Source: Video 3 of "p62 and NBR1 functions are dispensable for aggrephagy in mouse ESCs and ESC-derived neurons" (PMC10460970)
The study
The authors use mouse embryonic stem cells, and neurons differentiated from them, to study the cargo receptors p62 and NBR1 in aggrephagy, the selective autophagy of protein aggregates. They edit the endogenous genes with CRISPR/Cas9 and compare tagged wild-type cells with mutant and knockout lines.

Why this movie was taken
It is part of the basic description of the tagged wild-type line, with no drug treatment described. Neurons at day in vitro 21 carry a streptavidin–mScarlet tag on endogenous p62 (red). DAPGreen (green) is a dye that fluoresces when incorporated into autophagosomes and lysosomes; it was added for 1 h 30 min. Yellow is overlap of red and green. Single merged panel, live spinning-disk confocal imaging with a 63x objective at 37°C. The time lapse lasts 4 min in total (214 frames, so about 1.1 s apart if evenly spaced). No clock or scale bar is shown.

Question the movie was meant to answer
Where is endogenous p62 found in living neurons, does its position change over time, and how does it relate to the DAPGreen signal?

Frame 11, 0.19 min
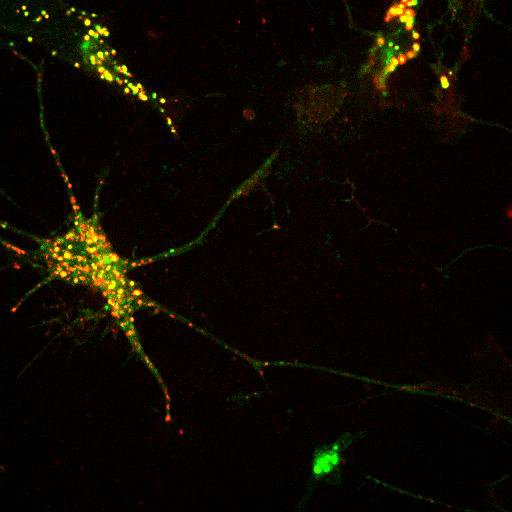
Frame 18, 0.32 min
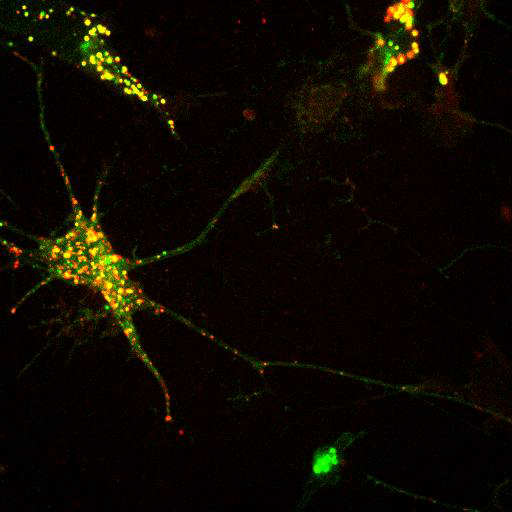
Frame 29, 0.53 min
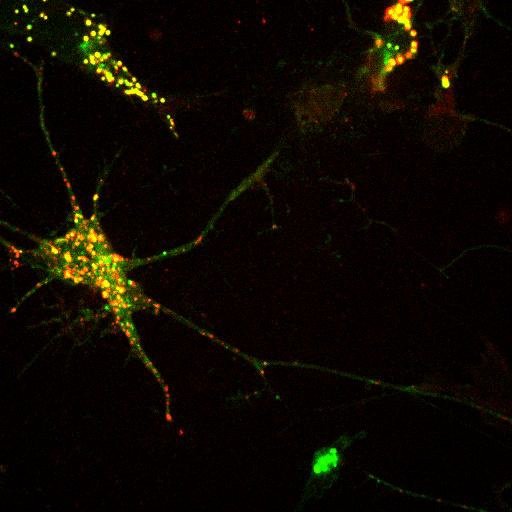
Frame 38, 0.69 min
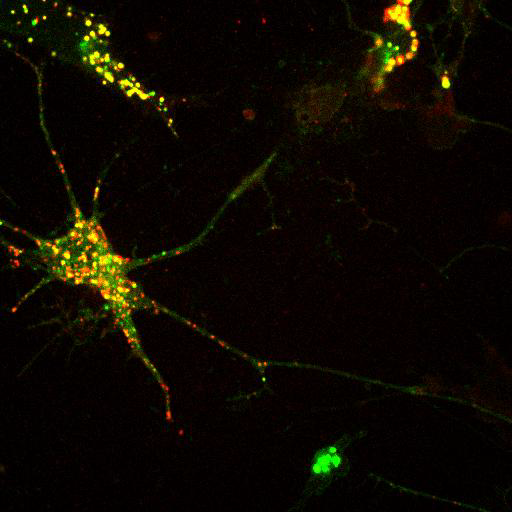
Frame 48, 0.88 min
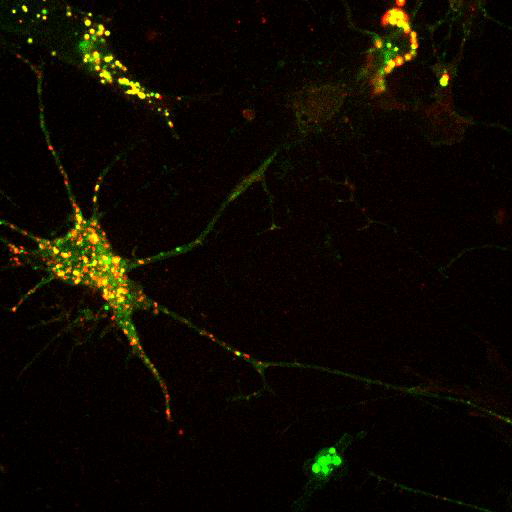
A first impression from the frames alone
The fastest p62 bodies are dye-poor, while double-positive bodies are mostly slow or local. Seen: long fast runs in the branched process and toward the faint neighbour are made mainly by p62-dominated bodies, whereas somatic double-positive bodies jostle and double-positive bodies in short processes make short, interrupted moves. Established: p62 condensates have no lipid membrane of their own, so sustained directed runs suggest a motor link or a carrier organelle. Inference: there may be a transported p62 pool upstream of, or separate from, dye-labelled autophagic compartments. Sequential channel capture and bleeding of the brighter label could bias this.

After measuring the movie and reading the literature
Fast p62 bodies are dye-poor in one neuron
In this one field, p62 bodies with little autophagy dye made 25 of the 30 fastest runs, but dye-rich bodies also ran far and fast, and the tendency was absent or reversed in the three other movies tested.

The question was whether p62 bodies poor in the autophagy dye DAPGreen are the fast travellers and double-positive bodies slow, which would hint at a p62 pool moving outside dye-labelled compartments.

As a general rule this fails. The three other movies I could test the same way do not show it. In the second wild-type movie the relation is slightly positive (10 runs, not significant), and in the LIR mutant brighter-dyed bodies run faster (24 runs, rho +0.55, p=0.005); combined with the F408V movie, rho is +0.41 (p=0.006). These sets are small and two of three are mutants, so they limit the claim rather than prove its opposite.

In the source movie the reader saw something. I traced 89 directed runs in five processes on colour-free kymographs. Dye-poor bodies made 25 of 30 runs above 1 um/s and had a median of 0.95 against 0.65 um/s. Processes differ in both colour and speed. With process controlled, the trend is weak run by run (p=0.13) but present when successive runs are merged into 68 presumed bodies (rho -0.31, p=0.014) and among runs above 1 um/s (p=0.01); it is not clear above 1.4 um/s or when single processes are left out. Run length is unrelated to colour.

Nor are dye-rich bodies merely local. One travels inward 16.5 um at 0.71 um/s and others exceed 1 um/s. In the soma, colour and step size are nearly unrelated, though crowding makes that test weak.

Colour is a property of the body, not of its motion: in 16 run/pause pairs the green fraction is unchanged (rho 0.90), which argues against channel delay or blur as the main cause. Bleed-through remains possible, since green follows red among dye-poor bodies. Dye-poor therefore cannot be called dye-free, or the reverse.

The best reading is ordinary: a mixed population of p62-positive autophagic and endolysosomal bodies with variable dye load, moving both ways, whose faster members happen to be dye-poor in this field. What carries them is untested; no organelle or motor marker was imaged with moving p62. Free mScarlet appears on a blot of pluripotent cells, not neurons, so lysosomal red signal is only a possibility.

The paper reports movement in all directions and plots incomplete overlap of p62 with the dye in processes, but I found no speed by dye content. RNA granules riding lysosomes (PMC6890474) are the nearest precedent for a carried condensate. A decision needs raw two-channel movies of several wild-type neurons with LAMP1 and LC3 markers.

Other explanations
1. A distinct, faster, dye-poor p62 pool on another carrier or upstream of autophagy (15%). For: body-level p=0.014, 25/30 of runs >1 um/s. Against: 0 of 3 movies repeat it; >1.4 um/s is not enriched once process is controlled (p=0.28); no carrier seen.
2. Optical or capture artefact as main cause (10%): channel delay, blur, green threshold. Against: run and pause f equal in 16 pairs; offset about 1 px at 3-6 px/frame. Bodies seen only while fast and faint were not tested by this.
3. Selection and non-independence by a single analyst (5%). Run level and body level differ (p=0.13 vs 0.014); the body merging rule used position, time and similar f and was chosen after the run-level result.
4. Bleed-through affects the label, not the speed: dye-poor could be dye-free.
5. Direction instead of speed: dye-rich 22 in/15 out vs dye-poor 18/34, pooled p=0.03, but 22 vs 19.3 expected once process is controlled, p=0.13: not supported.

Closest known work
Nearest opened: PMC10460970 (source): same cells, p62 moves in all directions and only partly overlaps the dye in processes; it does not relate speed to dye.
PMC6890474 (opened in passages): membraneless RNA granules ride on lysosomes both ways in axons, and velocity differs with and without a lysosome; other condensate, carrier identified.
PMC9768381 (opened in passages): axonal autophagosomes classed as retrograde, anterograde or stationary/bidirectional; nearly all LC3 organelles LAMP1-positive; no p62 speed in the passages.
PMC5947577 (opened): DAPGreen stays near constant in brightness through autophagy; not neurons.
Not opened: PMC9634976 (tried, unavailable), PMC11455771, PMC9452499, PMC12005423 (search openings only).
New: only the per-run numbers of speed against dye content. No paper relating them was found.

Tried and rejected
Oriented-line detector: fast class no better than frame-shuffled null; only its channel-offset estimate is used. Automatic tracker: in A 14 windows at 2.5-5 px/frame vs 9 in the null, so its steep fall in green fraction (0.39 to 0.19) is not relied on. Process D excluded as too crowded. My first reading, that the within-field trend disappears once process is controlled, was too strong: body-level and >1 um/s tests show it. The direction effect failed stratification. The first picks in V2/V4 were conspicuous runs, so a broader colour-blind set was traced.

